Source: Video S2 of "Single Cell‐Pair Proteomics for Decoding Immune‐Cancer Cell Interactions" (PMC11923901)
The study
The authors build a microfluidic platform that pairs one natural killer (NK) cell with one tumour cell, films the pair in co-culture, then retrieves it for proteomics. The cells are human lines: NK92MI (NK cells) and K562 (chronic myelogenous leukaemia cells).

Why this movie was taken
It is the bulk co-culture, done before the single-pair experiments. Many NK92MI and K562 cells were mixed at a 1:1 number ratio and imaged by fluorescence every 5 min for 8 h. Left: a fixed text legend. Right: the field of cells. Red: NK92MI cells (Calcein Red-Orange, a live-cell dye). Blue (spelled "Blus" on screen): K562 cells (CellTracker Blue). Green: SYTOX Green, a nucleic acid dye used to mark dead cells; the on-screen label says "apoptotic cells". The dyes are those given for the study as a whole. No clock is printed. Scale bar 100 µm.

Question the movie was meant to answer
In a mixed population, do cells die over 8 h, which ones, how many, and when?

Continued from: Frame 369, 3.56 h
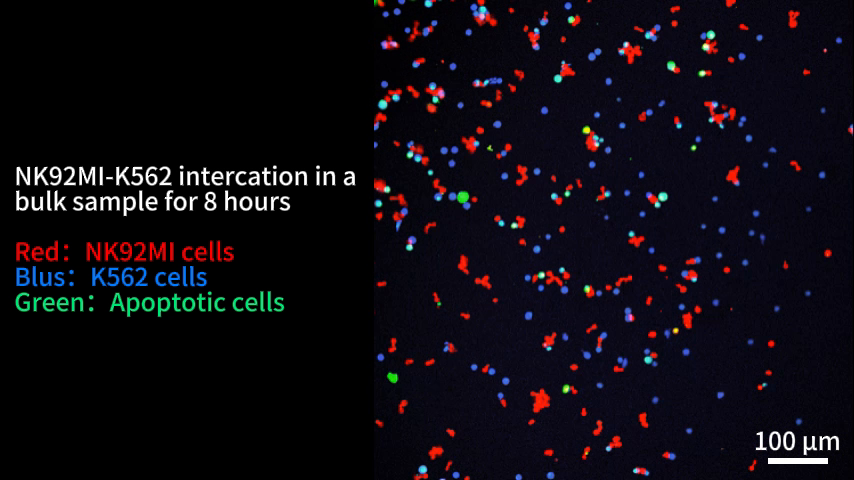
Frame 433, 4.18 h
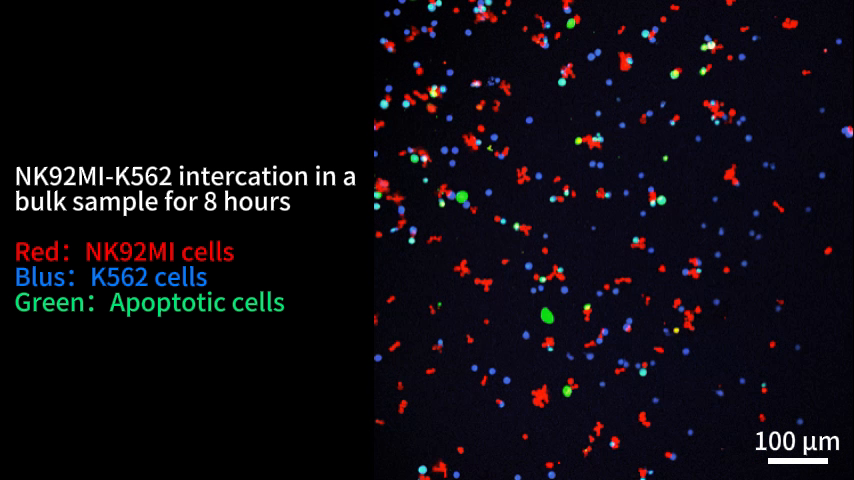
Ruptured K562 cells are turning into large SYTOX-only bodies, and other K562 cells die by a different route. Near the top, the remnant of a lysed K562 cell swells from about 12 to 17 µm beside its NK cell while its CellTracker fades almost completely, and the remnant at the large lower NK clump does the same. Bodies without CellTracker can therefore be K562 cells, so counting only double-labelled cells would miss them.

Left of centre, a K562 cell held by NK cells and already partly SYTOX-positive bursts at about 3.75 h with a faint haze: its membrane had leaked long before it lysed.

At upper left, two K562 cells near NK cells break progressively into small CellTracker-positive pieces without SYTOX, and another does so right of centre. This fits caspase-driven blebbing into membrane-sealed apoptotic bodies, a death SYTOX would miss.

The largest SYTOX-only body below centre is no fresh kill: it drifts in as a blur from about 3.95 h, crosses some 300 µm, then sharpens, like settling dead material. Most K562 cells remain SYTOX-negative.

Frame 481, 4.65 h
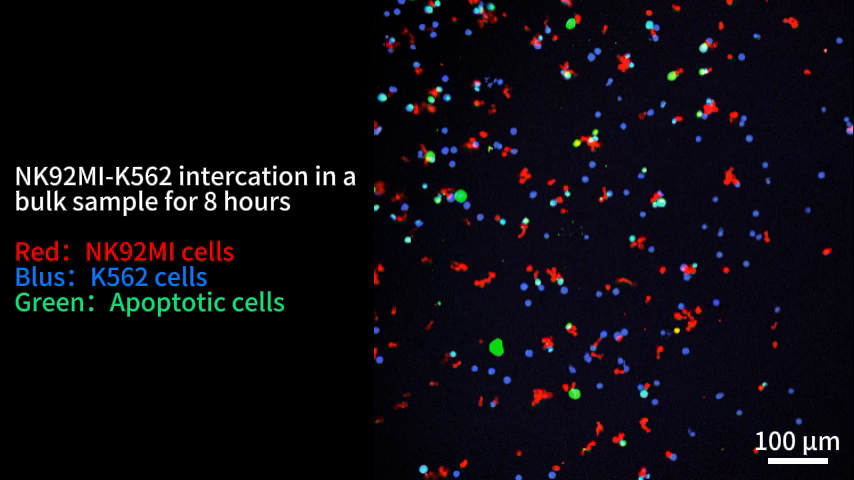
NK92MI cells spend most of this interval holding and covering corpses, two of which rupture. At the upper edge of the upper-central NK cluster, a small SYTOX-positive K562 piece sheds a haze at about 4.5 h and becomes a bright SYTOX-only remnant; at the upper-right cluster, another does the same at about 4.6 h. These are late stages of existing deaths. The separate compact body beside the upper-central cluster keeps calcein with SYTOX throughout, so an injured NK cell remains plausible there.

At upper left, an NK cell lies over a SYTOX-positive K562 cell at 4.42–4.49 h, then uncovers it by 4.65 h, so that calcein–SYTOX overlap was coverage and not NK death. The fragmented K562 material nearby still excludes SYTOX, as sealed apoptotic bodies could.

The large SYTOX-only body travels about 120 µm past stationary neighbours, so flow probably carries loose dead material. Several left-side NK cells turn dim in a single step at 4.65 h, which points to a focus or exposure change before calcein loss. Most K562 cells remain SYTOX-negative.

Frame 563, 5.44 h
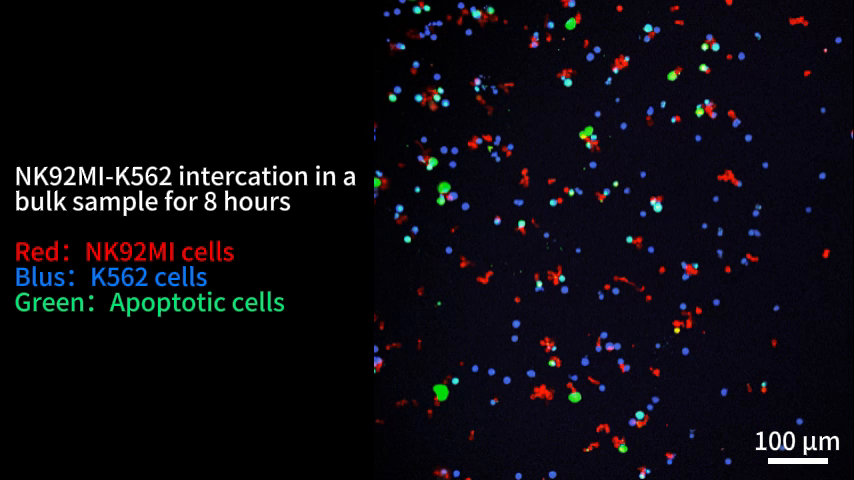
NK92MI cells are losing calcein while K562 cells begin to break up more widely. Total calcein signal falls gradually, by about a quarter on the left of the field and under a tenth on the right. Mere bleaching should not differ so much across one field, so dye efflux or declining NK health is possible, though uneven focus or illumination could contribute.

Right of centre, several K562 cells turn lobed or split into small pieces while excluding SYTOX, some with no NK cell touching them. This looks like apoptotic blebbing, from an earlier hit or spontaneous stress.

At the upper-right and upper-central NK clusters, the remnants of ruptured K562 cells enlarge into SYTOX-only bodies, so their nucleic acid is spreading and no new death need be invoked. Beside the upper-central one, the older double-labelled body loses most of its calcein, as a dying NK cell would.

The small cell right of centre with both dyes stays put and round, so attached debris is unlikely. Two intact K562 cells move about 60 µm and the large SYTOX-only body about 110 µm, so some 'dragging' I credited to NK traction may be flow. Most K562 cells remain SYTOX-negative.

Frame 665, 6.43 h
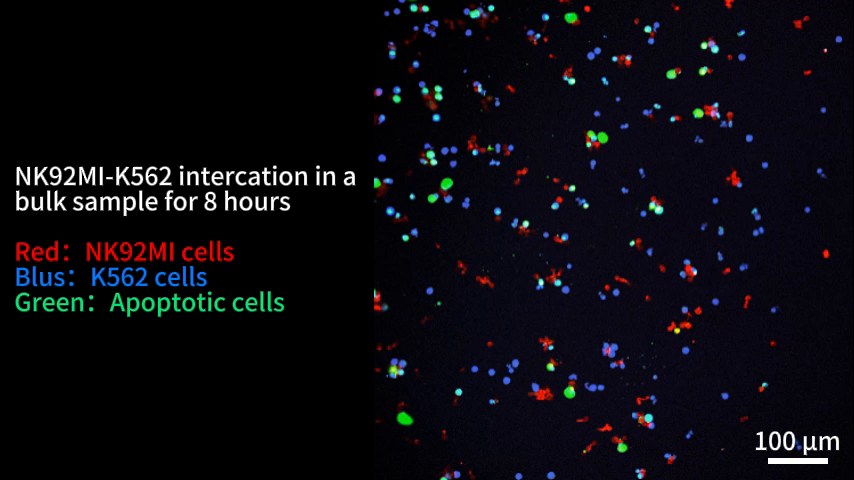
K562 cells are now fragmenting across the field: round, SYTOX-negative ones fall from about 70 to 50 of some 150, while lobed or small SYTOX-negative ones become correspondingly common. Many of these touch no NK cell. Apoptotic blebbing behind a still-sealed membrane would look like this, either delayed after a contact or spontaneous.

Other K562 cells keep dying in place: one at upper centre beside an NK cell bursts at about 5.6 h with a SYTOX haze. NK calcein keeps falling until about 6.2 h, again least on the right.

At lower centre, K562 cells gather into a compact rosette overlapping NK cells between about 5.77 and 6.10 h, and exclude SYTOX at 6.43 h. K562 cells do not crawl well, so drift and NK adhesion probably assemble it. A second mixed cluster shifts in from the left edge, with a SYTOX-positive body beneath it and a calcein–SYTOX overlap within it at 6.43 h: a fresh kill, NK injury or a covered corpse.

The two SYTOX-only bodies at the upper-central cluster move apart; the larger has itself swollen to about 25 µm. The large drifting body moves about 80 µm without fragmenting.

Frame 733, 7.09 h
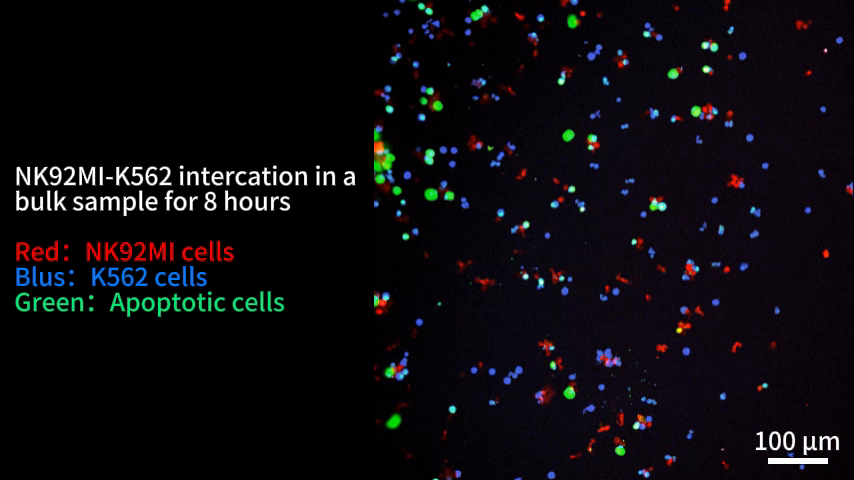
K562 cells keep fragmenting and rupturing at NK92MI contacts, while the largest gain in SYTOX comes from dead material arriving. At the left edge, a mass of SYTOX-positive bodies around a calcein-bright core comes into view between 6.87 and 7.09 h. It was probably carried in as an aggregate of corpses and NK cells, so counting it as new deaths would inflate killing.

In an NK group at lower centre, a SYTOX-positive K562 cell bursts at about 6.5 h, leaving a smaller remnant in a faint haze. Left of centre, a partly SYTOX-positive K562 cell travels about 80 µm with an NK partner past nearly stationary neighbours, which favours NK dragging; it ends smaller and brighter among a few CellTracker-positive pieces, so it is probably breaking up, though I see no haze. Round, SYTOX-negative K562 cells have fallen below a third of the total.

At the upper-central cluster, a SYTOX-only body moves around the rim from about 6.76 h and lies about 40 µm away by 7.09 h. NK adhesion to corpses can therefore end, whether by release or flow. In the lower-left mixed cluster, the earlier calcein–SYTOX overlap opens by 6.54 h, favouring a covered corpse over NK injury. The lower-central rosette remains SYTOX-negative.

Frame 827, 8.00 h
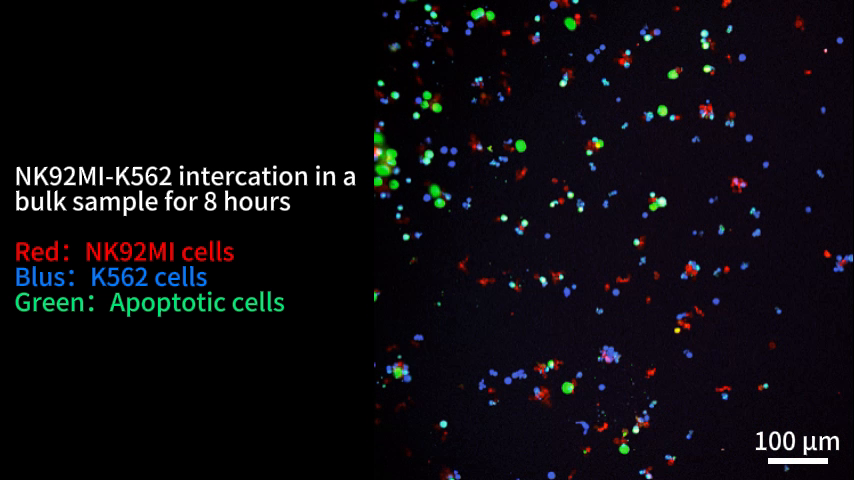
NK92MI cells end the 8 h holding live and dead K562 cells, and K562 cells are still dying. Left of centre, a partly SYTOX-positive K562 cell beside a dim NK cell bursts at about 7.26 h with a haze; a second, touching an NK cell, does so at about 7.44 h, and a third near the top at about 7.8 h. All had been leaking before they lysed.

By 8.00 h only about 40 of some 150 K562-labelled objects are round and SYTOX-negative; about 50 to 60 carry SYTOX, and most of the rest are lobed or fragmented. About four fifths of the SYTOX-positive ones touch NK cells, whereas most fragmented ones do not. NK contact thus goes with membrane failure, while fragmentation may also reflect delayed or spontaneous apoptosis.

Large SYTOX-only bodies drift leftward by about 55–80 µm, one exiting the field, and a mixed, SYTOX-negative cluster enters from the right, so transport distorts any simple death count. The small double-labelled cell right of centre still holds both dyes, as a dying NK cell or sealed fragment could. The lower-central rosette stays SYTOX-negative. Without a K562-only control, the spontaneous share is unknown.

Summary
NK92MI cells crawl into contact with K562 cells, which mostly stay round and drift. In other work, such contacts can form synapses that deliver perforin and granzymes; neither is labelled here. Single K562 cells touching NK cells take up SYTOX from about 0.3 h, fastest between 0.4 and 1.2 h, when SYTOX-positive K562 cells rise from about 10 to 31; the number then changes little until after 2.4 h and reaches 50–60 by 8.00 h. Many of these cells leak for an hour or more, then burst in a brief SYTOX haze (1.36, 1.5, 2.8 and 3.02 h, at least four at 3.16–3.31 h, and repeatedly to 7.8 h). Several remnants lose CellTracker and swell into large SYTOX-only bodies. From about 4 h, and mostly after 5 h, other K562 cells fragment with little SYTOX, as in apoptotic blebbing. NK cells linger on corpses and steadily lose calcein. Drift carries in dead material, including a large aggregate near 7 h.

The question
Largely answered for K562 cells. SYTOX-positive objects rise from about 11 to 85, of which K562-labelled ones rise from about 6 to 50–60 of some 150; round, SYTOX-negative K562 cells fall from about 118 to 40. Deaths are asynchronous, with well-followed uptake at upper right (by 0.58 h), far left (0.47–0.51 h) and upper left (from 0.73 h). At 4 h, 36 of 37 SYTOX-positive K562 cells touched an NK cell, against 32 of 84 intact ones, which supports contact killing, although NK cells also hold corpses. One NK cell is probably seen dying (2.75 h). Limits: drift and overlap distort counts, SYTOX misses early apoptosis, and there is no K562-only or NK-only control; elsewhere, K562 cells in microwells died spontaneously in only a few percent of cases (PMC4820656). The movie holds 194 distinct images, so 8 h means one per 2.5 min; if they were 5 min apart, all times would double.

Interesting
1. NK cells stay on corpses for tens of minutes to hours, yet at upper right one moves from a SYTOX-positive K562 cell to an intact one, which fails about ten minutes later. NK92-MI contacts over an hour are known (PMC5216932). I am sure of the association, less of its cause: adhesion, persistent ligands or clumping would all fit. Blocking LFA-1 or NKG2D while timing detachment from SYTOX entry would test it.

2. K562 cells seem to die in two ways. Leak, rupture and swelling happen mostly at NK contacts; fragmentation with little SYTOX is as common or commoner away from them. I am confident of both patterns, unsure whether fragmentation is delayed granzyme or death-receptor killing, or spontaneous. In the paper's single-pair movie, one killed K562 cell also becomes SYTOX-only. Granzyme, caspase-8 and caspase-3 reporters, with K562-only wells, would separate them.

3. Calcein area falls by about 60% from the start to about 6.2 h, then levels off; total signal drops most on the left and least on the right. Simple bleaching would not predict that, and sharpness does not worsen, but a step at 4.65 h is optical. Efflux or failing NK health are possible; confidence is low. NK-only wells, unilluminated controls, a stably expressed fluorescent protein and annexin V would distinguish these.

